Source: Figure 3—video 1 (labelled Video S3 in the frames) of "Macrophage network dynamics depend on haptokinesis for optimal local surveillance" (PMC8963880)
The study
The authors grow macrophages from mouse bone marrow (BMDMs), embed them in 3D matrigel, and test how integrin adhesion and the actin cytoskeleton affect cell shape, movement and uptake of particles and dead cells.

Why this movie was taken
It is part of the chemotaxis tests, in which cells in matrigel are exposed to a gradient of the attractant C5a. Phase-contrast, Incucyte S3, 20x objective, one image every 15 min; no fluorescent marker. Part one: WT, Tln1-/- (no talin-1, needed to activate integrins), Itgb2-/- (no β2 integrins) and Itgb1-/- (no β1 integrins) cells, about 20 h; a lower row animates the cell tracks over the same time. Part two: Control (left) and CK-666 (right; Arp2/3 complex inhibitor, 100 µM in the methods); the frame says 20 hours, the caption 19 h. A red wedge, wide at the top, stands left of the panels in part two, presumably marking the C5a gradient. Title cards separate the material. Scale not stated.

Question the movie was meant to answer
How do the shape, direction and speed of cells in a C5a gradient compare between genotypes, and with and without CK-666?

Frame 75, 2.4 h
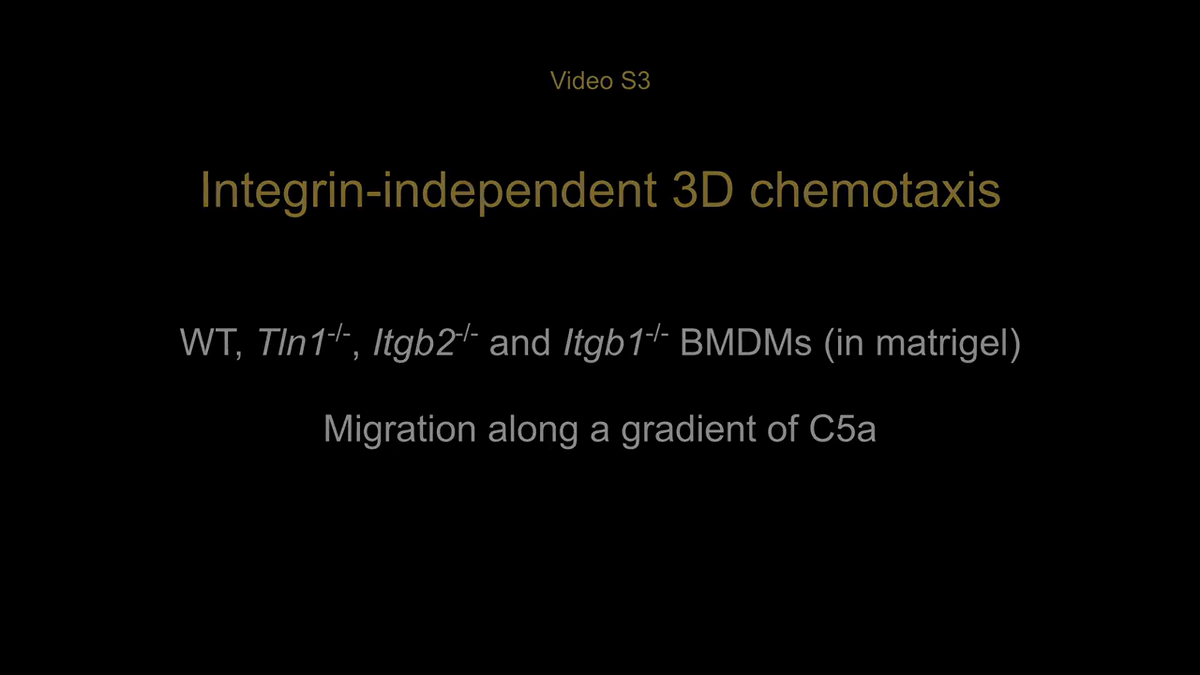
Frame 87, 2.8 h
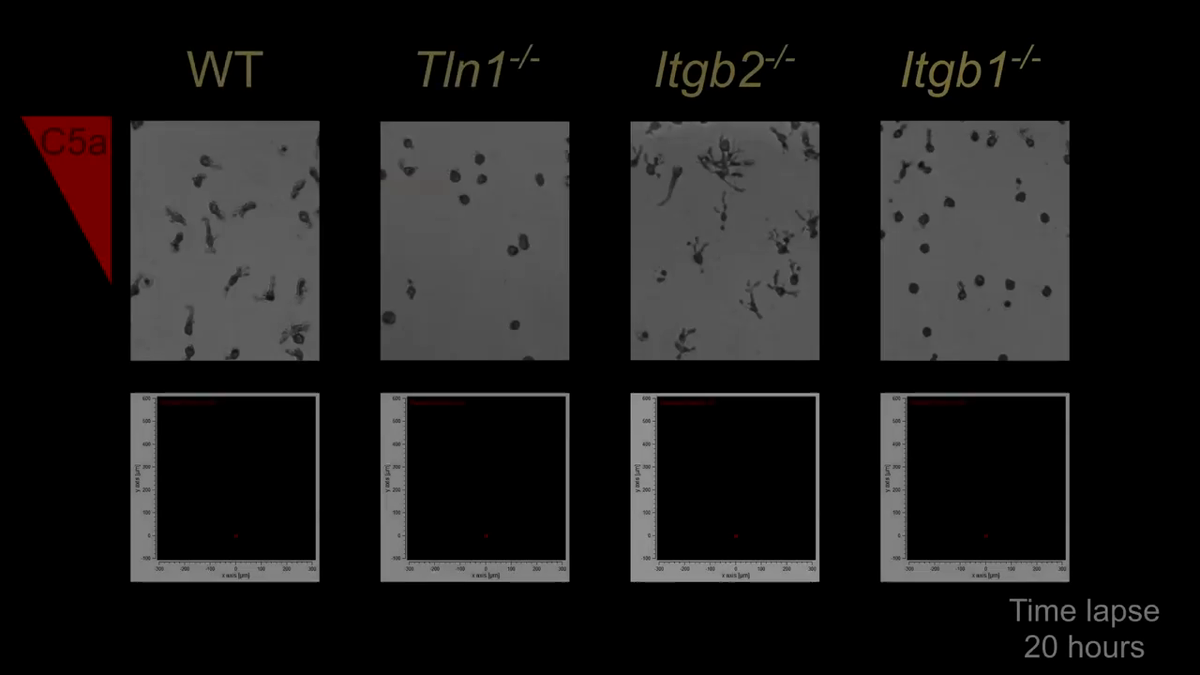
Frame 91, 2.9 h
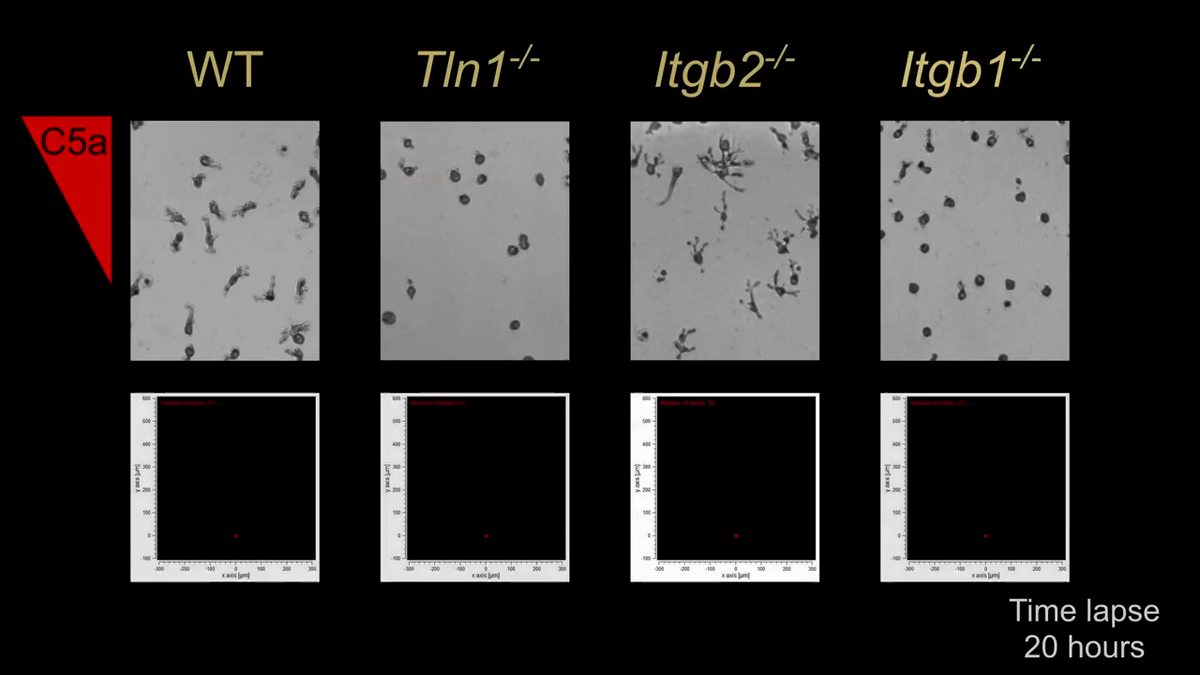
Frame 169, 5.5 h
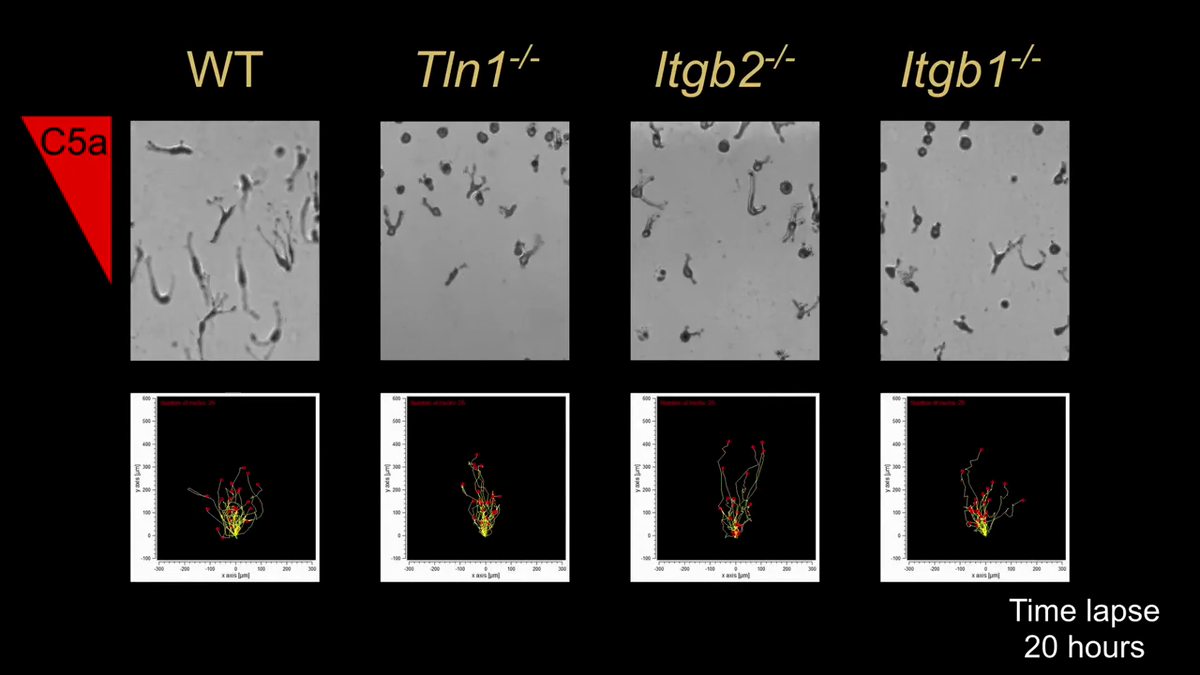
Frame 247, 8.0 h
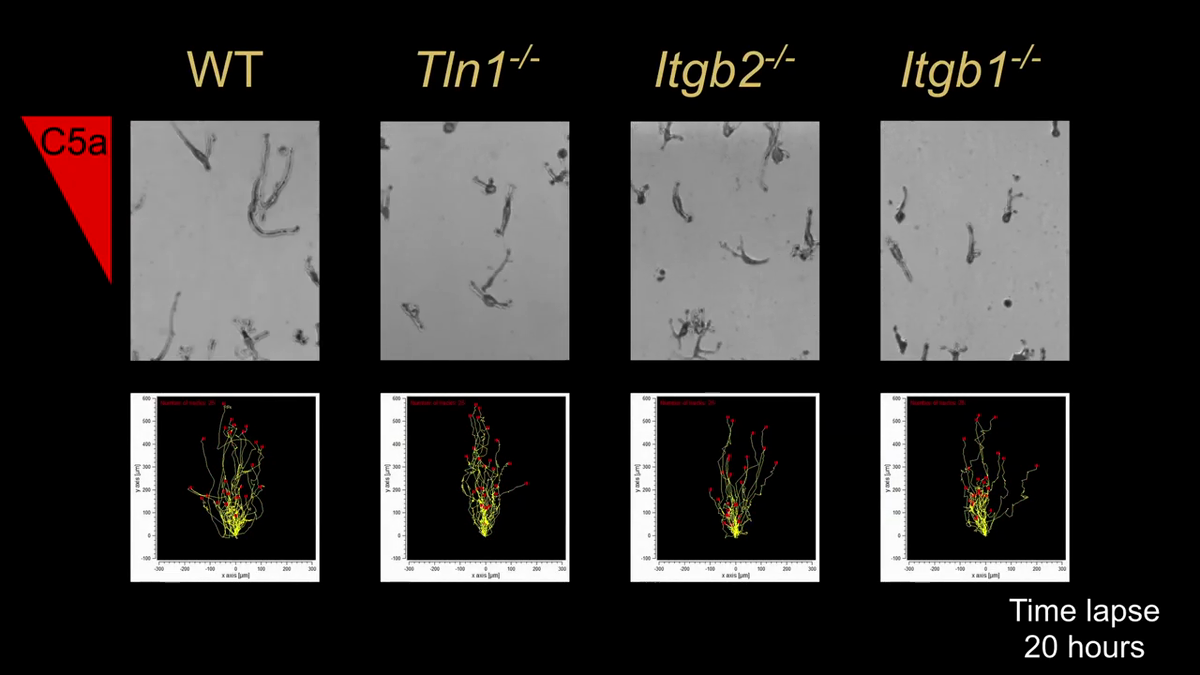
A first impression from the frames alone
Rounding and waiting near high C5a is clear in the knockouts but not obvious in WT. Seen: rows of round cells stand at the high-C5a end in all three knockouts at different times (Itgb2-/- about 4.0-5.1 h, Tln1-/- 5.1-5.7 h, Itgb1-/- 5.1-6.8 h), and most later regrow arms. WT cells in the same zone generally keep their arms. The notes describe the pause but not the WT contrast. Inference: all cells may lose their gradient cue at high C5a, with integrin anchorage holding WT cells stretched while poorly anchored cells collapse to spheres. Adhesion would then preserve shape and perhaps polarity when signalling saturates. Itgb2-/- cells do it too although they began branched, so β1 loss is not required.

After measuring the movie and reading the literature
Talin-lacking macrophages round up and pause near attractant
In one movie field, 7 of 25 tracked segments of mouse macrophages lacking talin-1 became still balls for an hour or more at the high-C5a end, against none of 25 for normal macrophages; the ball is also their resting shape, and in the β1- and β2-integrin mutants the effect is not separable from normal once dividing cells are left out.

The first reader saw balls near the C5a source in all three integrin mutants but not in WT, and proposed that adhesion preserves shape when the signal saturates. Two tests cut this down. Dividing cells are common among the balls, and per segment only the talin-1 mutant clearly differs from WT.

Of track segments spending an hour or more in the top zone, 7/25 Tln1-/- were round for at least four images, against 0/25 WT and 0/25 Tln1 in the middle zone (p=0.010, uncorrected, one field each). Itgb1-/- has 5/26, but three belong to dividing cells or likely daughters, leaving 2/23 (p=0.22 against WT). Itgb2-/- has 3/28, or 2/27 without a dividing cell, and 2/26 in its middle zone. The Itgb2 rounding is mainly in the first 4 h, in the only panel with a bright top edge.

The Tln1 case looks like biology. Cells climb with arms, then become still spheres for up to 6 h, moving 0.3 px per 15 min while armed neighbours move 3.1. No division was seen among them. Pausing is not special to the mutant: armed WT cells also slow at the top, 1.0 px against 3.7 in the middle. What differs is shape.

The sphere is also the resting state. Without C5a, 70/150 Tln1 images are round against 2/61 WT. The simplest reading is that the Tln1 cells return to rest when guidance fails, while WT cells have arms with or without guidance. That guidance fails there is not shown. The well is about 11 nM by my arithmetic from the Methods, and a later paper that I opened, PMC13061319, finds that mouse macrophages steer best below 10 nM, with saturation suggested above.

Several results go against this. The rounding fades although C5a should persist, and later Tln1 cells cross the zone with arms. CK-666 cells, described as round in random migration, are never round at the top (0/76). Distances to the source are unmatched between crops. Regrowth of arms by the same cell is not established. No other opened movie has a gradient, so the effect cannot be repeated here.

The source text, Fig 3 and both supplements report resting shapes and gradient-driven migration, with some round mutant cells in stills, but not this reversal. It is a small, plausible extension of the paper. Gradient withdrawal and uniform C5a on polarised WT, Tln1-/- and Itgb1-/- cells, with a cell-cycle marker and a measured source distance, would decide it.

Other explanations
1. Unmatched crops as the main cause of the WT contrast (about 25%). Only Itgb2 has a bright band at the top edge (146 to 166 grey levels), perhaps the gel border; WT may lie farther from the source, and its focus changes. Against: WT slows at the top too. Defocus does not make spheres into long arms.

2. Mitotic rounding and slow daughter respreading (about 10% for Tln1; the larger share for Itgb1). For: four divisions; 34/58 Itgb1 round images. Against in Tln1: balls sit 4-6 h with no division seen.

3. Anchorage lost in any integrin mutant, β2 included, the first reader's version (about 5%). Itgb2 is 2/27 at top and 2/26 in the middle after excluding a dividing cell; it is branched without C5a (1/55 round), and its rounding is mostly in the first 4 h, as an acute retraction at C5a arrival might be.

4. Local gel properties, crowding or spacing at the top (about 10%). Not excluded. Death is unlikely for Itgb1 (divisions seen) but not formally excluded for Tln1 cells that leave round.

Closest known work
PMC8963880 (source, opened): same cells; reports resting roundness and C5a-induced polarisation and movement, not the reversal near the source.
PMC13061319 (opened, passages): BMDMs deplete C5a, shape imposed gradients, move in waves, steer less well at high C5a; no integrin mutants or rounding in passages read.
Left as new: only that Tln1-/- cells go back to still spheres at the high-C5a end while WT there slow but keep arms, in one field each.
PMC7066204 (abstract only, not opened): too much attractant saturates receptors.
PMC10104879 (abstract only, not opened): mitotic cells reduce adhesion and round.

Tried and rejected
Repeated frames: none in the sequence. Threshold sensitivity: stable. Static debris removed. First segmentation script gave no output, replaced. Fixed-distance rounding rejected: armed cells later cross the zone. Some automatic WT and Itgb2 'round' runs were clipped or misjudged cells. Pooling the three knockouts was rejected after a check, and β1 was dropped from the main claim. Literature searches 24, 32, 37 gave no direct match.

